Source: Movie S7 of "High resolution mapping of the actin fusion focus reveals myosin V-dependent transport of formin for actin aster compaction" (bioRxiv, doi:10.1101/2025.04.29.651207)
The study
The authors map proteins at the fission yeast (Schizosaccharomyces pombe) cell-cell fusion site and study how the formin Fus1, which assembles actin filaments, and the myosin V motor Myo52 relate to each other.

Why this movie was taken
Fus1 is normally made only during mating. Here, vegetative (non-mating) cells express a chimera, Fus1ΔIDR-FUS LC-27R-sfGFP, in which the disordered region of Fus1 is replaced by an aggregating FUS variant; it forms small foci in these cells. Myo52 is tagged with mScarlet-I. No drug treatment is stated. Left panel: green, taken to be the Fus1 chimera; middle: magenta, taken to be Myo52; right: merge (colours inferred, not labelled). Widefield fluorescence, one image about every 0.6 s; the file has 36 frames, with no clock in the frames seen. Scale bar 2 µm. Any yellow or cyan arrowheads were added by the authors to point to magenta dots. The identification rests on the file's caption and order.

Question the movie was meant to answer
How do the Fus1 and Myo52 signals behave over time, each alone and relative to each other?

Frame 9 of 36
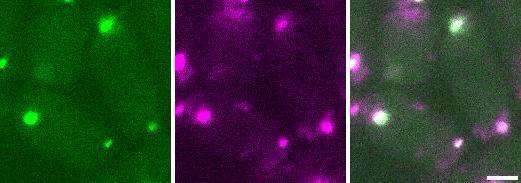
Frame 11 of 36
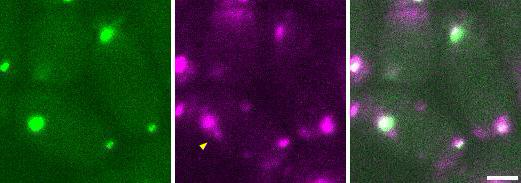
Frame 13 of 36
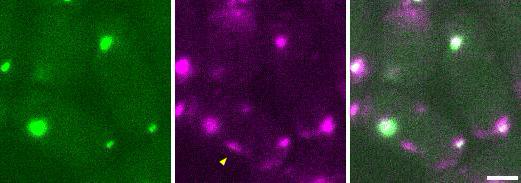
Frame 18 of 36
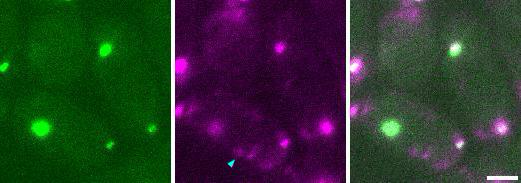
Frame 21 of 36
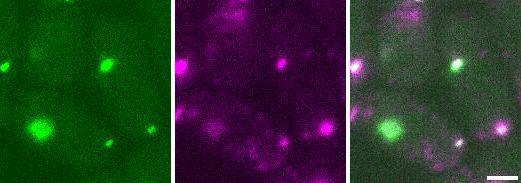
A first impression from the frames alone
Myo52 leaves a formin cluster in successive packets that carry no visible Fus1 chimera and follow nearly the same route. Seen: a Myo52 lobe appears ahead of the moving cluster (frame 11), separates (12), runs along the cell side (13-15) and stalls. A second, fainter dot follows nearly the same line from about frame 15. The chimera shows no partner signal in either dot, and Myo52 on the parent cluster drops. Established: myosin V walks toward barbed ends, and formins hold barbed ends. Inference: the departing motors probably use filaments whose barbed ends lie elsewhere, for example at the far pole. A cluster that should act as a motor sink would then also be a relay or source. The chimera also advances slightly around each departure, which suggests tug and slip: motors pull the aggregate until they detach. The authors' arrowheads mark these dots, so the departures themselves are not a new sighting. The directional paradox and the link to chimera steps are the open points.

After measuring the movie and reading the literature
Myosin runs on after its formin cargo stalls
In one yeast cell a dot of the motor protein Myo52 separates from a moving clump of the formin Fus1 and runs ahead along the cell side, as the authors already report; the idea that the clump is tugged forward at each departure failed in this cell.

What cannot be tested comes first. This movie has no actin or vesicle marker, one focal plane and 0.6 s steps. It shows one cell and two Myo52 dots, so track polarity and cause remain inference.

Fus1 builds actin filaments and holds their barbed ends; Myo52 walks towards barbed ends. The first reader saw Myo52 leave a Fus1 cluster and asked whether that is a paradox, and whether the cluster is tugged at each departure.

One departure is seen. In frame 11 a Myo52 lobe projects ahead of a cluster already running from the pole; in frame 12 it is separate. It moves at about 1.2 µm/s, two to three times the cluster's speed, then slows where a weak Myo52 spot already sat. After separation it carries no detectable chimera: at most 0.06 green per red, against about 0.75 at the pole focus, in a test that recovers injected spots at 0.15. The second dot follows almost the same line but first appears 1.3 µm from the cluster, so its origin is not seen (1 of 2).

Ordinary traffic is a serious rival. The paper reports about seven Myo52/Ypt3 runs per cell per minute, about 0.8 in the 7 s watched. In the right cell of S8, weak Myo52 spots use the route ahead of the Fus1 dot. For the first packet, the timing and size of the loss from the cluster favour departure.

Tug and slip fails: 0 of 2 departures is clearly locked to an advance. The run began four frames before the lobe, was slowing when it appeared, made one larger step at frame 14 and stopped, then drifted slightly back.

Cluster Myo52 falls to about half by frames 17–20 while Fus1 stays. One control focus is stable but the pole and top foci also lose red, so exact size is uncertain. The ratio of Myo52 to Fus1 also falls at the stall in both cells of S8, making 3 of 3 author-selected cells. But a focus in S4 pauses with little Myo52 loss. Motor loss therefore goes with these stalls but is not shown to cause them.

The source paper already makes the main point. Figure 5D is this cell, and the text says the formin stops, Myo52 continues, and a track must extend ahead, on cables from other Fus1, For3 or Cdc12. That answers the paradox. 'Relay or source' adds a name, not evidence. What is left is a set of measurements in one cell. The finding is mostly ordinary and explained.

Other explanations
1. Ordinary Myo52 traffic, perhaps with vesicles, passing the cluster: about 25% for packet 1, 50% for packet 2. For: the paper gives about 7 long-range Myo52/Ypt3 movements per cell per minute in vegetative cells (Figure S4), so about 0.8 would be expected in the 7 s here; a passing dot would be hidden in the cluster halo in frames 8–10 (inference); S8 right shows weak dots on the route ahead of the Fus1 dot. Against, for packet 1: cluster Myo52 begins to fall as it separates, by about the packet's own signal.
2. Tug and slip: about 5%. For: one 0.48 µm/s step at frame 14. Against: 0 of 2 departures clearly locked to an advance; the run began first; slight backward drift with packet 2.
3. Bleaching or defocus as the main cause of the Myo52 fall: about 15%. For: pole and top foci also lose red. Against: cluster green stays high, right focus keeps its red.
4. A little Fus1 below detection in the packets: about 25%. Pole-like proportion is excluded for packet 1.
5. Loss of the cluster's own actin, not departure, lowers Myo52: about 20% for the later fall. For: the paper finds Myo52 enrichment needs Fus1 actin assembly (K1112A). Not testable here.
6. Colour delay mimics separation: excluded. The lag is 3–4 px; the packet is 37 px away in frame 14.

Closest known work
Nearest: the source preprint 10.1101/2025.04.29.651207 (opened): same cell, same dots, essentially the same conclusion. Left as new: only the measurements (packet speed, Fus1 limit, Myo52 fall) in 1 cell.
PMC9671092 (passages opened): Fus1 in interphase cells forms foci that recruit Myo52, displaced by latrunculin A; no departing packets in the passages read.
PMC2605553 (passages opened): For3 leaves cable tips and rides retrograde flow passively; a different motion.
PMC5409535 (passages opened): multiple Myo52 dots in rng8/9 mutants at the mating focus; not departures.
PMC11974856 (abstract opening in search only): attachment and detachment of budding-yeast Myo2 through adaptors; different cargo.

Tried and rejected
Gaussian fits failed once the core was saturated and wide; centroids and aperture sums used. The spot detector's noise estimate failed from frame 19; only frames to 18 used. Green directly under the red dot could miss Fus1 moved between colours, hence the search ahead with injection test. Green under the lobe in frame 11 (z 6.9) and weak values in frame 15 for packet 2 (z 2.7) and frame 20 at the packet 1 site (z 2.6) go against absence; frame 11 and 15 may be cluster spill-over, and the route search did not cover frames 11, 15 of packet 2, or 20. 'Stall because motors left' weakened by the S4 test. The S8 left Fus1 track wobbles in frames 15–19. Not possible here: actin imaging, for3 deletion, motor-dead Myo52, 3D tracks, many departures.

